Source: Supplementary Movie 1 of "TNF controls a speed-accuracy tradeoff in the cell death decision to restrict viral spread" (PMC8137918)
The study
The authors combine live imaging and mathematical modelling to examine how macrophages and the cytokine TNF affect herpes simplex virus-1 (HSV-1) infection and cell death decisions in populations of mouse cells.

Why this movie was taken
It is one of four co-culture conditions (activated, naive or activated TNF-knockout macrophages, or none). Here mouse NIH 3T3 fibroblasts are cultured with 50% activated mouse bone marrow-derived macrophages (primed with interferon gamma, then lipopolysaccharide) and infected with HSV-1 at MOI 1. Left panel: cell nuclei in cyan (Hoechst, which brightens sharply when a nucleus condenses) and HSV-1 in purple (fluorescently tagged capsid protein VP26). Right panel: the infection in the left panel colour-coded by time of infection; darker colours are earlier, lighter colours later, black is no infection. Widefield epifluorescence; the printed clock runs from 0.0 to 67.0 h over 135 frames, about 0.5 h per frame. Scale bar 100 µm.

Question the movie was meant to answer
Where and when do cells become infected over about three days in the presence of activated macrophages, and how far does infection extend?

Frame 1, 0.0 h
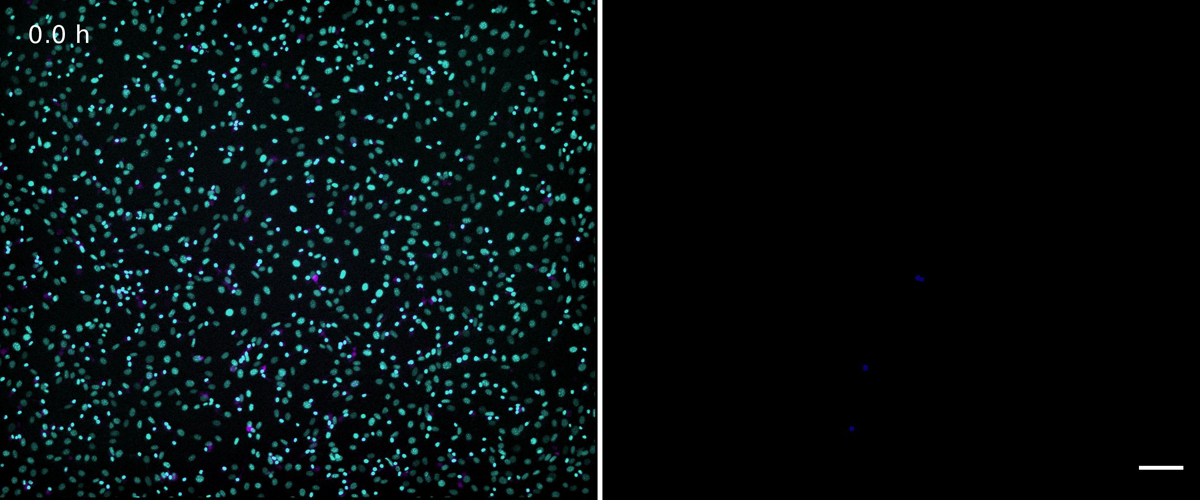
This co-culture sets a lytic virus against fibroblasts sharing their dish with inflammatory macrophages. HSV-1 normally enters a cell, delivers its DNA to the nucleus, expresses genes in a cascade and assembles capsids there. VP26 is a late capsid protein, so strong nuclear VP26 reports advanced replication rather than entry, and cells with early or blocked infection stay dark. At MOI 1, random delivery would leave roughly a third of cells without an infectious particle, open to later spread. Macrophages primed with interferon gamma and LPS are known to secrete TNF and other antiviral mediators, and the experiment asks whether their presence limits how many fibroblasts reach late infection, and when.

At the start the layer is dense, intact and essentially uninfected. Large oval nuclei with bright specks, the chromocentres typical of mouse cells, are probably fibroblasts; the many small, compact, bright nuclei between them are probably macrophages, though Hoechst alone cannot exclude some condensed dying cells. Faint signal in the VP26 channel lies mostly beside small nuclei rather than filling large ones, and only three spots are scored as infected. If the clock starts near inoculation, this is too early for new capsid protein, so macrophage autofluorescence or engulfed virus and debris is likelier.

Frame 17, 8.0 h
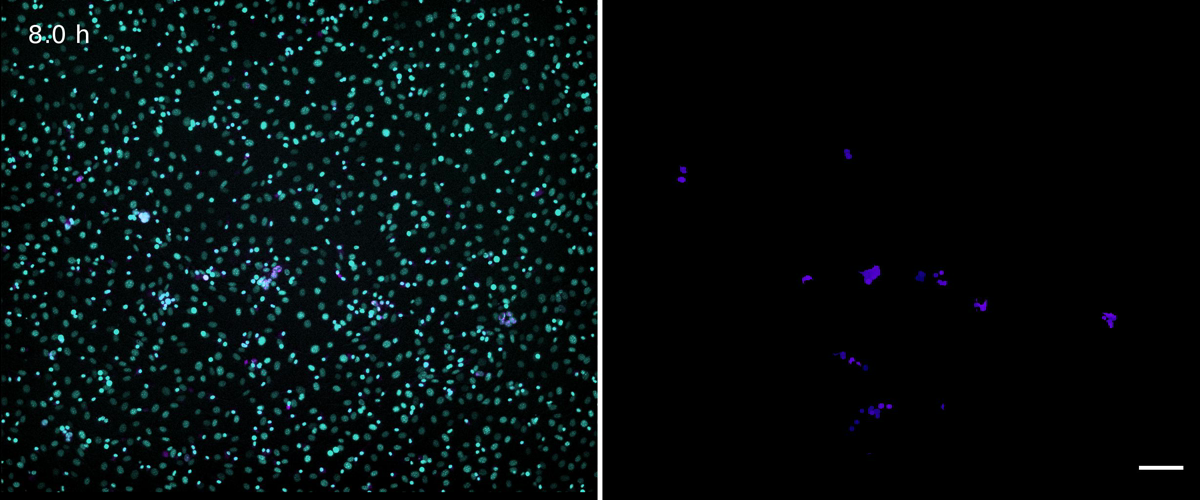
A small number of cells have reached late HSV-1 gene expression, and they do so in scattered foci rather than across the layer. In the most obvious focus, several nuclei draw together and look pale and mottled by about 1.5–2.5 h, then gain VP26 from about 3–4 h, strengthening steadily to 8 h. That order fits replication compartments pushing host chromatin aside before capsid protein accumulates, and such early capsid protein suggests that the clock started some time after inoculation. The crowding could be infected cells rounding up or fusing, or macrophages gathering around them; a macrophage-free companion movie shows the same crowding, so macrophages are not required for it.

Another group gains VP26 by about 4.5–5.5 h, and at 7 h its nuclei abruptly become intensely Hoechst-bright and compact, suggesting condensation and death soon after late infection. It is not scored on the infection map, which therefore probably misses some infected cells. The map also appears cumulative, so its earliest marks persist without proving continuing infection.

Most nuclei remain intact and VP26-negative. The macrophage-free companion has no more mapped infection at 8 h, so slow onset or inefficient delivery explains the sparse start better than restriction by macrophages.

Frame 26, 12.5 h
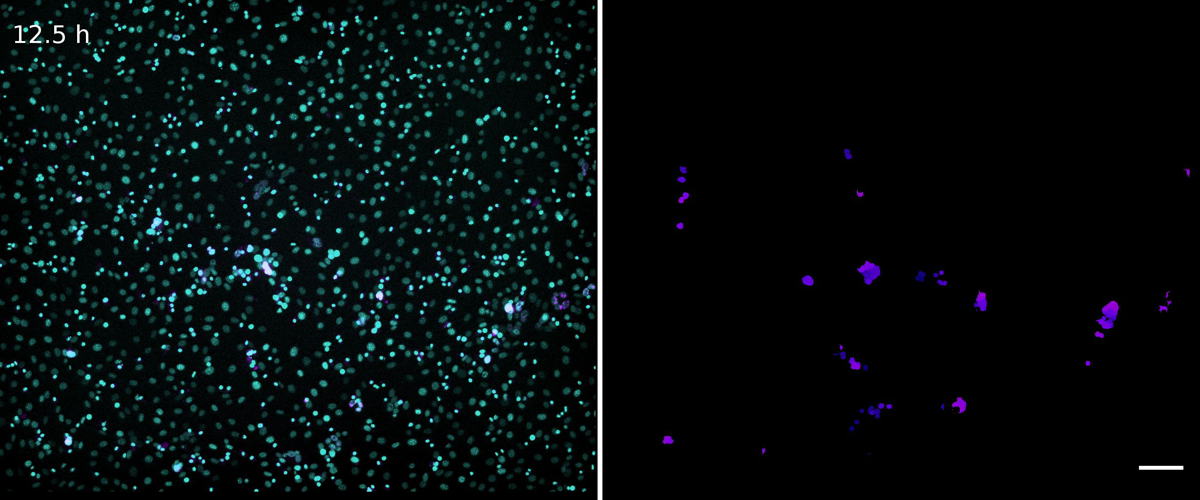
The earliest infected foci are now dying, while new ones reach late infection. The central focus still holds separate, mottled VP26-positive nuclei at 9 h, but by 9.5 h they have collapsed into one compact mass, intensely bright with Hoechst, that persists to 12.5 h. A second focus, toward the right edge, does the same between 10 and 11 h. Chromatin condensation is therefore abrupt after hours of VP26 signal, so these cells probably made capsids before dying. Whether the virus, TNF or both triggers death is not shown.

A new group above the central focus repeats the earlier sequence: large oval nuclei crowd together and pale, then gain faint VP26 by about 12–12.5 h. Because the crowded nuclei look like fibroblasts, fusion or contraction now seems likelier than macrophage gathering as the initial cause.

New infections appear both beside older foci and in isolation, consistent with local spread plus slower primary infections. Most nuclei still lack clear VP26.

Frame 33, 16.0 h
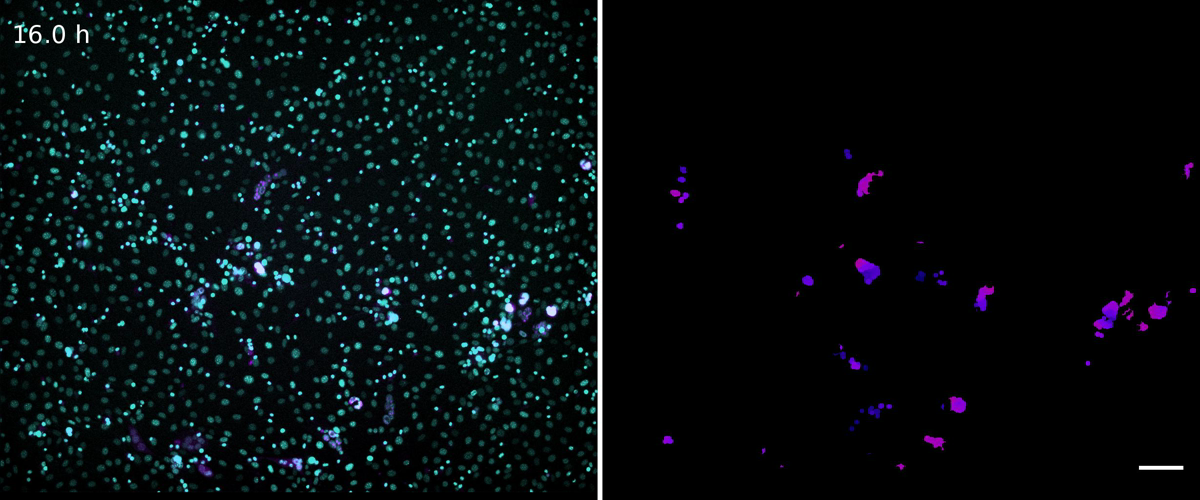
Infection is now advancing mainly as multinuclear groups that mature together, next to older foci and at new sites low in the field. The group above the central focus strengthens in VP26 from 13 to 16 h while its nuclei stay uncondensed. Near the right edge, one VP26-positive cluster collapses into a compact, Hoechst-bright mass between 12.5 and 13.5 h; pale, mottled nuclei beside it then gain VP26 by 16 h, as expected if virus passes to neighbours.

Left of the central focus, nuclei pack into a column by about 14 h, then show faint VP26 by 16 h, again placing crowding before detectable capsid protein. A lower group holds its nuclei in a ring throughout. Shared timing and ordered nuclei favour cell fusion, although membranes are unlabelled. Fusion would let virus spread without release into the medium.

Some VP26-positive groups at lower left remain unscored, so the map still underestimates infection. Most of the upper layer remains intact and VP26-negative.

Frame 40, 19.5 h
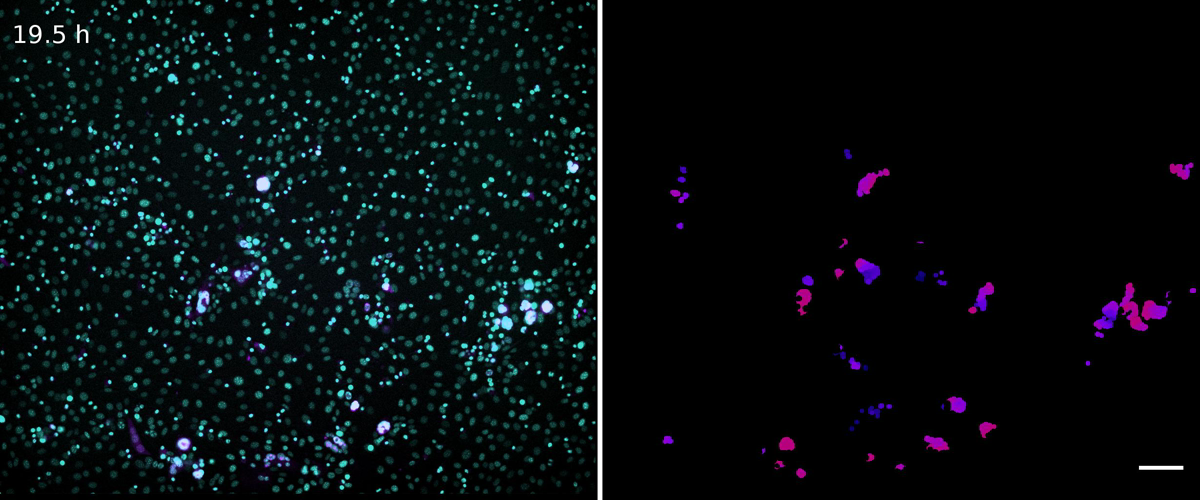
Death is now overtaking the infected groups, each collapsing as a unit. The group above the central focus keeps separate VP26-positive nuclei until 18 h, then is a single compact, Hoechst-bright mass at 18.5 h, about six hours after capsid protein first showed. The lower ring condenses in the same half hour, and the elongated group beside it between 19 and 19.5 h. Such abrupt collapse of many nuclei together strengthens the case for shared cytoplasm, so one death decision, viral or TNF-driven, probably claims the whole syncytium.

The oldest dead syncytium is already breaking down: the central mass, condensed since 9.5 h, keeps its VP26 until 18 h, then loses it and shrinks to small fragments by 18.5–19 h. In the right-hand focus, the mottled nuclei that gained VP26 by 16 h have condensed by about 18.5 h beside earlier dead masses. Meanwhile, pale nuclei right of centre draw into a rosette from 18 h with little VP26, probably the next syncytium.

At lower left, VP26-positive nuclei visible at 16 h are mapped only around collapse at 19 h, so the map can date infection late. Most of the upper layer stays VP26-negative.

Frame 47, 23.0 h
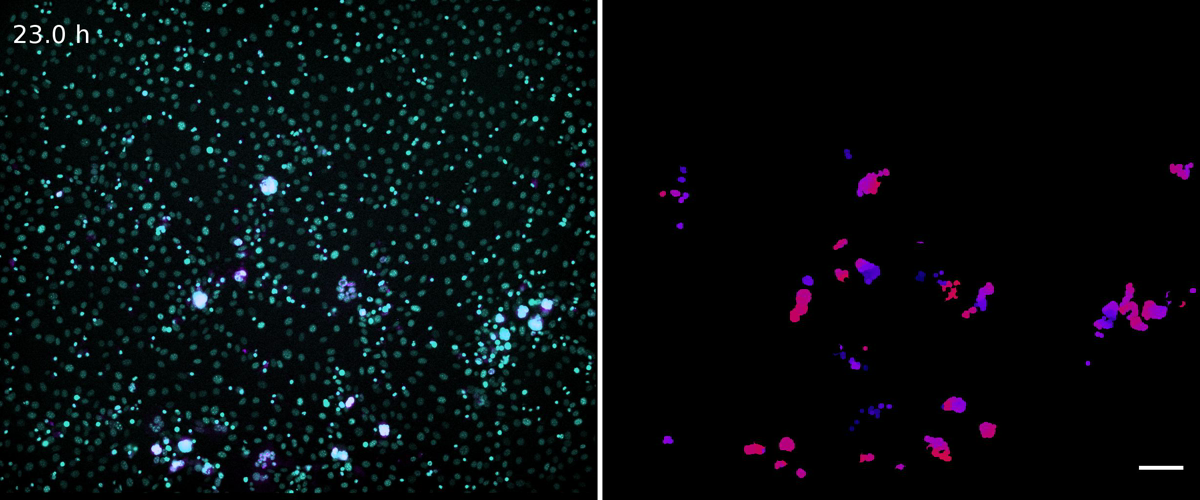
Infection keeps advancing through small multinuclear groups, each on its own clock. The pale rosette right of centre gains VP26 from about 21 h and is clearly positive but uncondensed at 23 h, so crowding again preceded late gene expression, as expected of a new syncytium.

Other groups are dying. Left of the central focus, nuclei form a Hoechst-bright ring around a VP26-rich core at 20–20.5 h, then close into one mass by 21 h; the core is probably shared cytoplasm holding capsid protein. At lower left, a long VP26-positive cell body shrinks into a ball by 20.5 h, then brightens with Hoechst. Low in the field, parallel nuclei collapse around 22.5–23 h, while a neighbouring VP26-positive group stays uncondensed.

Pale nuclei now cluster near the lower-left dead masses, suggesting local spread. Some apparent map growth is dead masses drifting, not new infection. The upper layer remains largely VP26-negative.

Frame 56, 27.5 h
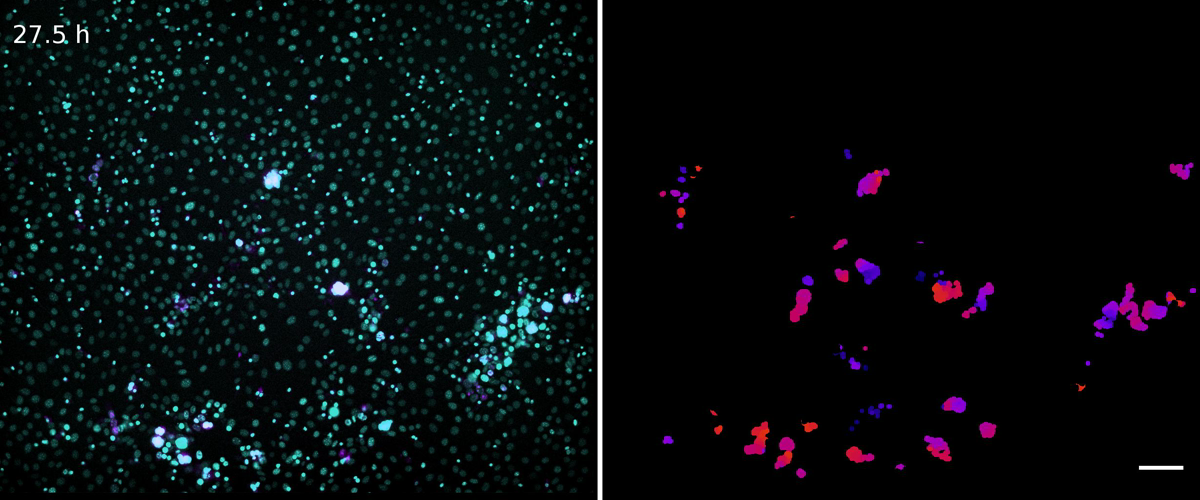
Dead syncytia are now breaking down, while new ones mature beside old foci. The rosette right of centre keeps separate, mottled nuclei until 25 h and is one Hoechst-bright, VP26-rich mass by 26 h, about five hours after capsid protein appeared. At lower left, one VP26-positive group collapses by 24.5 h and the elongated one beside it by 26 h.

The mass left of the central focus, condensed since 21 h, holds together until 25 h but is loose, dim fragments with residual VP26 by 26–27.5 h. A lower mass, compact and intensely Hoechst-bright at 24–25 h, pales from 26 h and is largely gone by 27 h. Condensation is probably followed by secondary rupture, which could release virus and debris; macrophage clearance is another possibility.

VP26 is newly visible in pale nuclei at far left, lower left and below the right-hand focus, consistent with local spread. Most of the upper layer remains VP26-negative.

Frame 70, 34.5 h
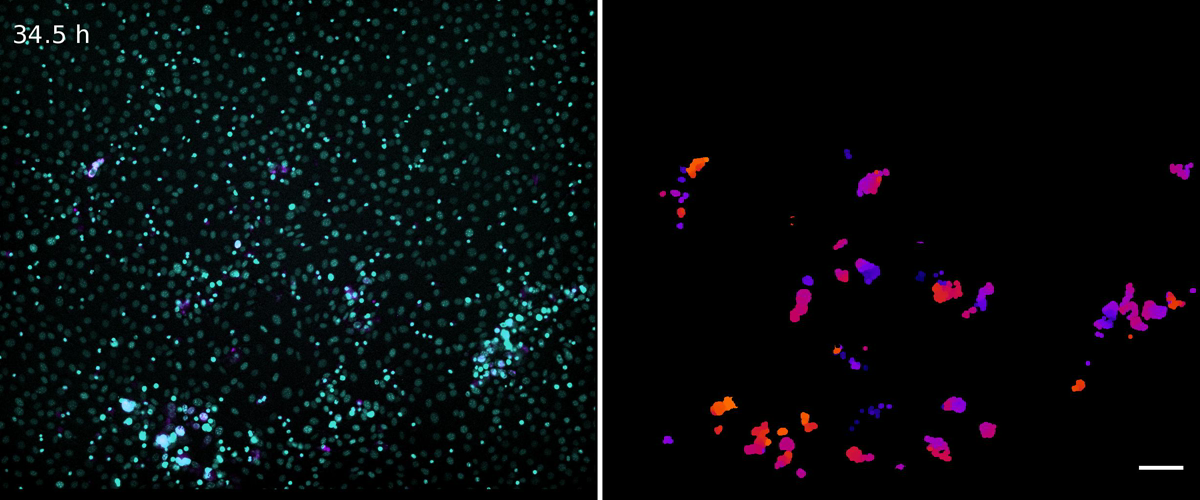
Infection is slowing into local growth around old foci while the dead syncytia disintegrate. The VP26-positive group at far left brightens and contracts with stronger Hoechst signal by 34.5 h. The elongated lower-left cell or syncytium intensifies in VP26 until 30 h, then is a compact ball by 30.5 h. Pale, mottled VP26-positive nuclei nearby remain uncondensed, so this focus still sustains late infection. The right-hand focus does too: the group at its lower edge collapses into a bright mass by about 29 h, while other mottled VP26-positive nuclei persist there to 34.5 h.

Breakdown follows condensation with variable delay. The rosette mass loses VP26 relative to Hoechst by 30 h and is loose fragments by 31 h, about 5 h after collapse; the mass above the central focus lasts about 13 h, fragmenting between 31 and 33.5 h. VP26 fading before fragmentation suggests leakage through failing membranes. Small, bright nuclei lie around the remnants, possibly macrophages clearing debris.

Almost all newly mapped infection lies in or beside existing foci, and most of the upper layer stays VP26-negative. Debris has not visibly ignited widespread infection: the map covers about 3% of the field here, against about 17% at this time in the companion movie without macrophages, consistent with neighbours being protected.

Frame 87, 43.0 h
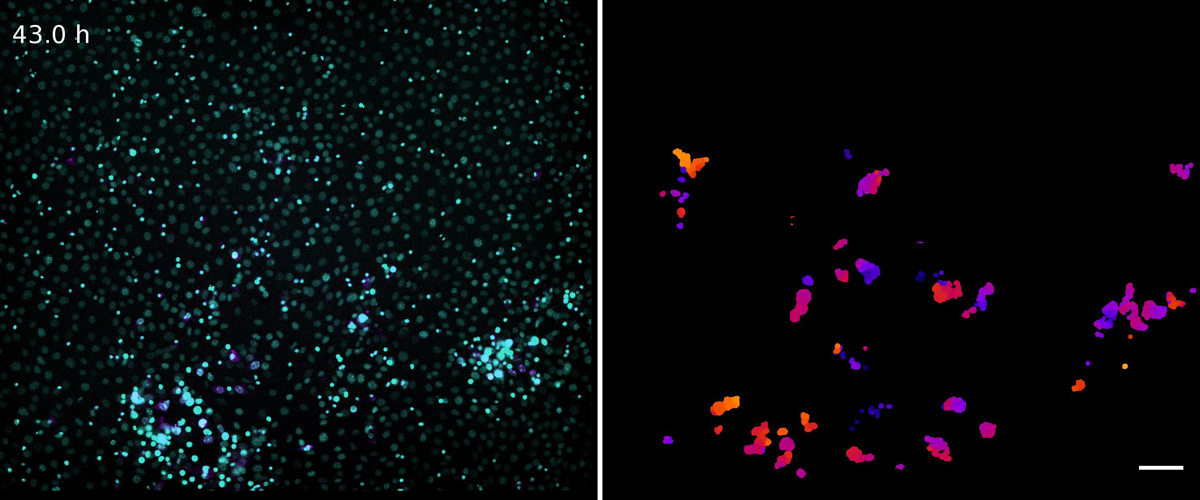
Infection has slowed to a crawl across the layer but still smoulders at the two largest foci. The far-left VP26-positive group becomes one compact, Hoechst-bright mass by 36–37.5 h, shrinks by 39 h and leaves only VP26-positive debris from 40 h, so it passes from collapse to breakdown in a few hours. Its enlarged mark on the map mostly follows this drifting mass. Elsewhere the map gains little beyond a small spot below the right-hand focus.

Within and above the lower-left focus, pale, mottled nuclei keep VP26 without condensing. Several just outside it gain VP26 from about 39–40 h and strengthen by 43 h, beside an older VP26-rich body. They are unscored, so local spread continues beyond the map. They stay spaced apart rather than forming a tight rosette, so transfer without extensive fusion is possible. At the right-hand focus, a few mottled VP26-positive nuclei persist at the lower edge, and some condense.

Cells without detectable VP26 are dying too. Beside the lower-left focus, a large speckled nucleus, probably a fibroblast's, shrinks and becomes uniformly Hoechst-bright between 39 and 41 h without gaining VP26. Similar round, bright nuclei accumulate there, most too large for macrophage nuclei. They could be uninfected bystanders killed by an inflammatory signal such as TNF, or infected cells dying before late gene expression. Either would remove hosts around the virus. The upper layer remains intact and VP26-negative, consistent with contained infection.

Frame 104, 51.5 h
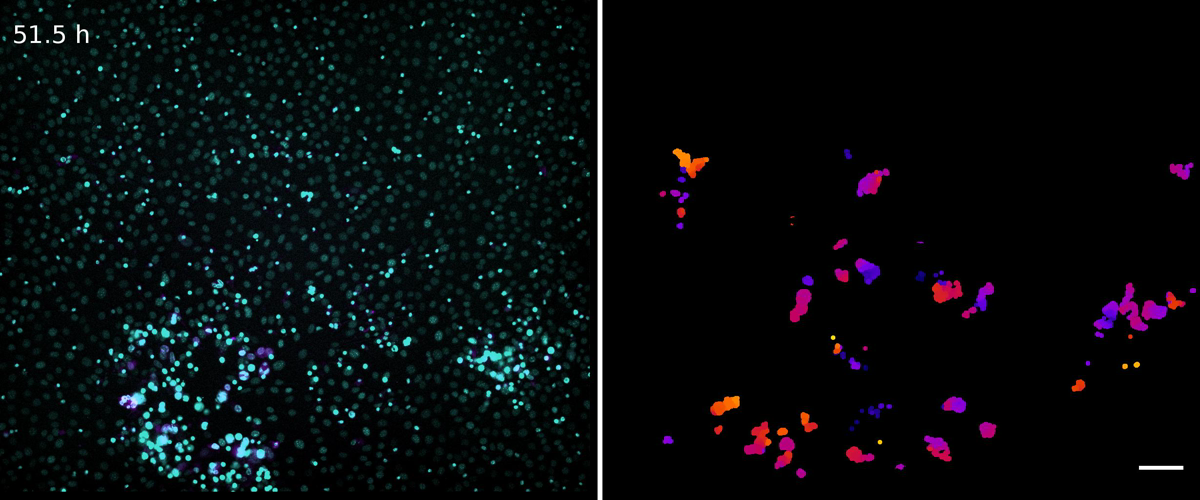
The lower-left focus is now growing outward like a plaque, a spreading lesion of infected and dying cells. Along its upper and right margins, more pale, mottled nuclei gain VP26 from about 47 h, and some gather into a tight group by 51.5 h, so local fusion again seems likely. At its left edge, a multinuclear group with faint VP26 at 48.5 h has its nuclei ringed at 50 h; they draw together and condense by 51.5 h but are still separate. Another VP26-positive group at the bottom condenses from about 48.5 to 51.5 h. A nucleus-poor gap opens inside the focus, probably as cells die, detach or retract.

Death without detectable VP26 grows with the plaque. About fifty large, round, Hoechst-bright nuclei in and around it lack VP26, roughly twice as many as at 38.5 h, while such nuclei nearly vanish from the upper right layer. Most are too large for macrophage nuclei, so they are probably condensed fibroblasts, killed either as uninfected neighbours, perhaps through TNF, or before late viral genes were expressed. Such death could deprive the virus of hosts, at the cost of tissue.

The right-hand cluster loosens without comparable new VP26. The map adds only a few isolated spots, missing this expansion, while the upper layer stays largely intact and VP26-negative.

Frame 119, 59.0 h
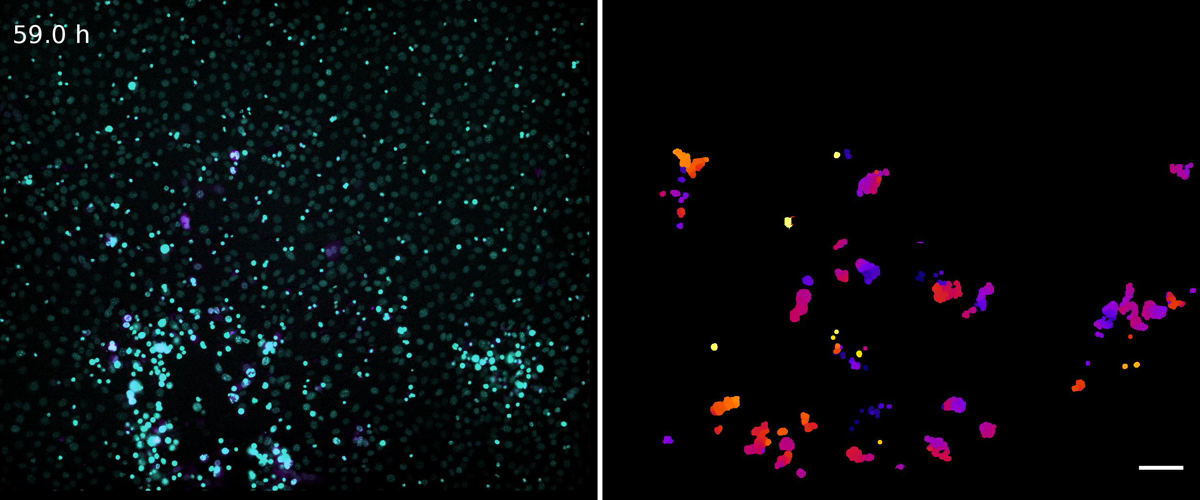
The lower-left plaque keeps hollowing out and expanding, and isolated infections now appear ahead of it. Above its margin, roughly 200–350 µm away, a small body of about three overlapping nuclei gains diffuse VP26 from about 55 h, strengthens, then contracts by 59 h. A second group, higher up, is faintly VP26-positive from about 55 h; its few nuclei contract and become Hoechst-bright at 57.5–58 h, roughly 3 h later. Another, with about two nuclei, to the right shows VP26 from about 56.5 h without collapsing. Each is probably a small fused group. The gaps between these groups and the plaque fit virus shed from dying cells into the medium better than fusion with the plaque, though carriage by mobile cells or delayed earlier infection remains possible. Containment of the upper layer is therefore weakening, at a few small foci.

Pale, VP26-positive nuclei also appear at the plaque's left and lower-right borders, while its nucleus-poor centre widens, probably through death and detachment. The left-edge group, condensed at 51.5 h, merges into one Hoechst-bright mass by about 54 h. The right-hand cluster shows no comparable VP26; many of its bright nuclei are too large for macrophages, so they are probably dead fibroblasts mixed with macrophages.

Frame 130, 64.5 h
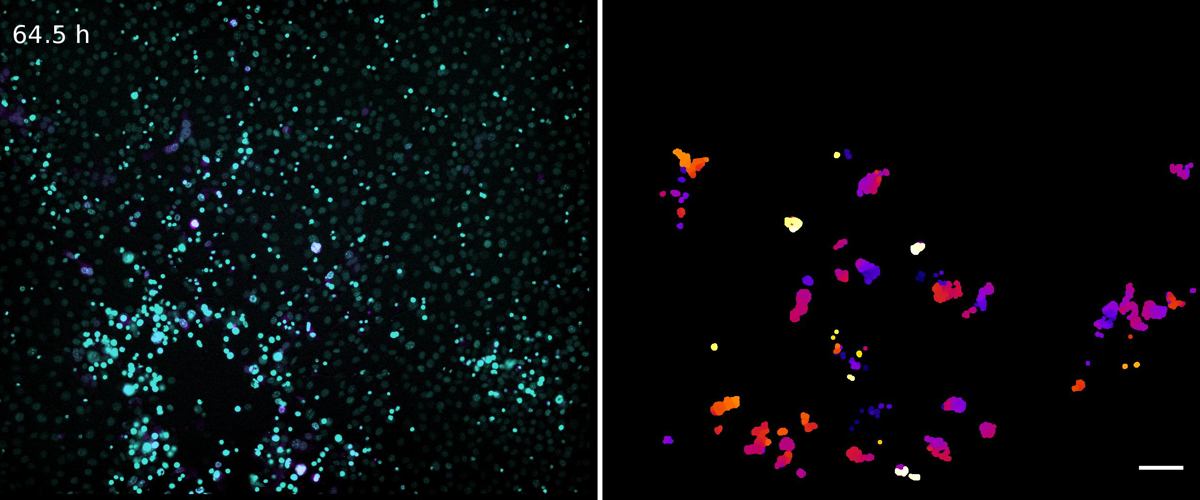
Infection is now establishing a second line of foci in the upper left layer, so the containment seen earlier is failing there. VP26 appears at the far left edge from about 60 h and in a pale, elongated group above the plaque from about 61–62 h, strengthening by 64.5 h. These sites lie hundreds of micrometres from the plaque, which favours released virus or mobile carriers over fusion, although the edge group may have spread in from outside the field.

The earlier outliers are dying on the familiar schedule. The body above the plaque becomes compact and Hoechst-bright by 59.5 h. In the same half hour the condensed group higher up loses VP26 from its larger mass while Hoechst stays bright, as expected if its membranes fail and contents leak. The one to the right contracts into a lobed, probably multinuclear body by 62 h, about 5.5 h after VP26 appeared. Mottled VP26-positive nuclei sit beside it by 64.5 h, suggesting local transmission. A group at the bottom contracts by 62.5 h and condenses by about 64 h.

The plaque's empty centre widens as rim cells shift outward, probably through retraction and detachment. The right-hand cluster and most of the upper right layer remain without obvious VP26.

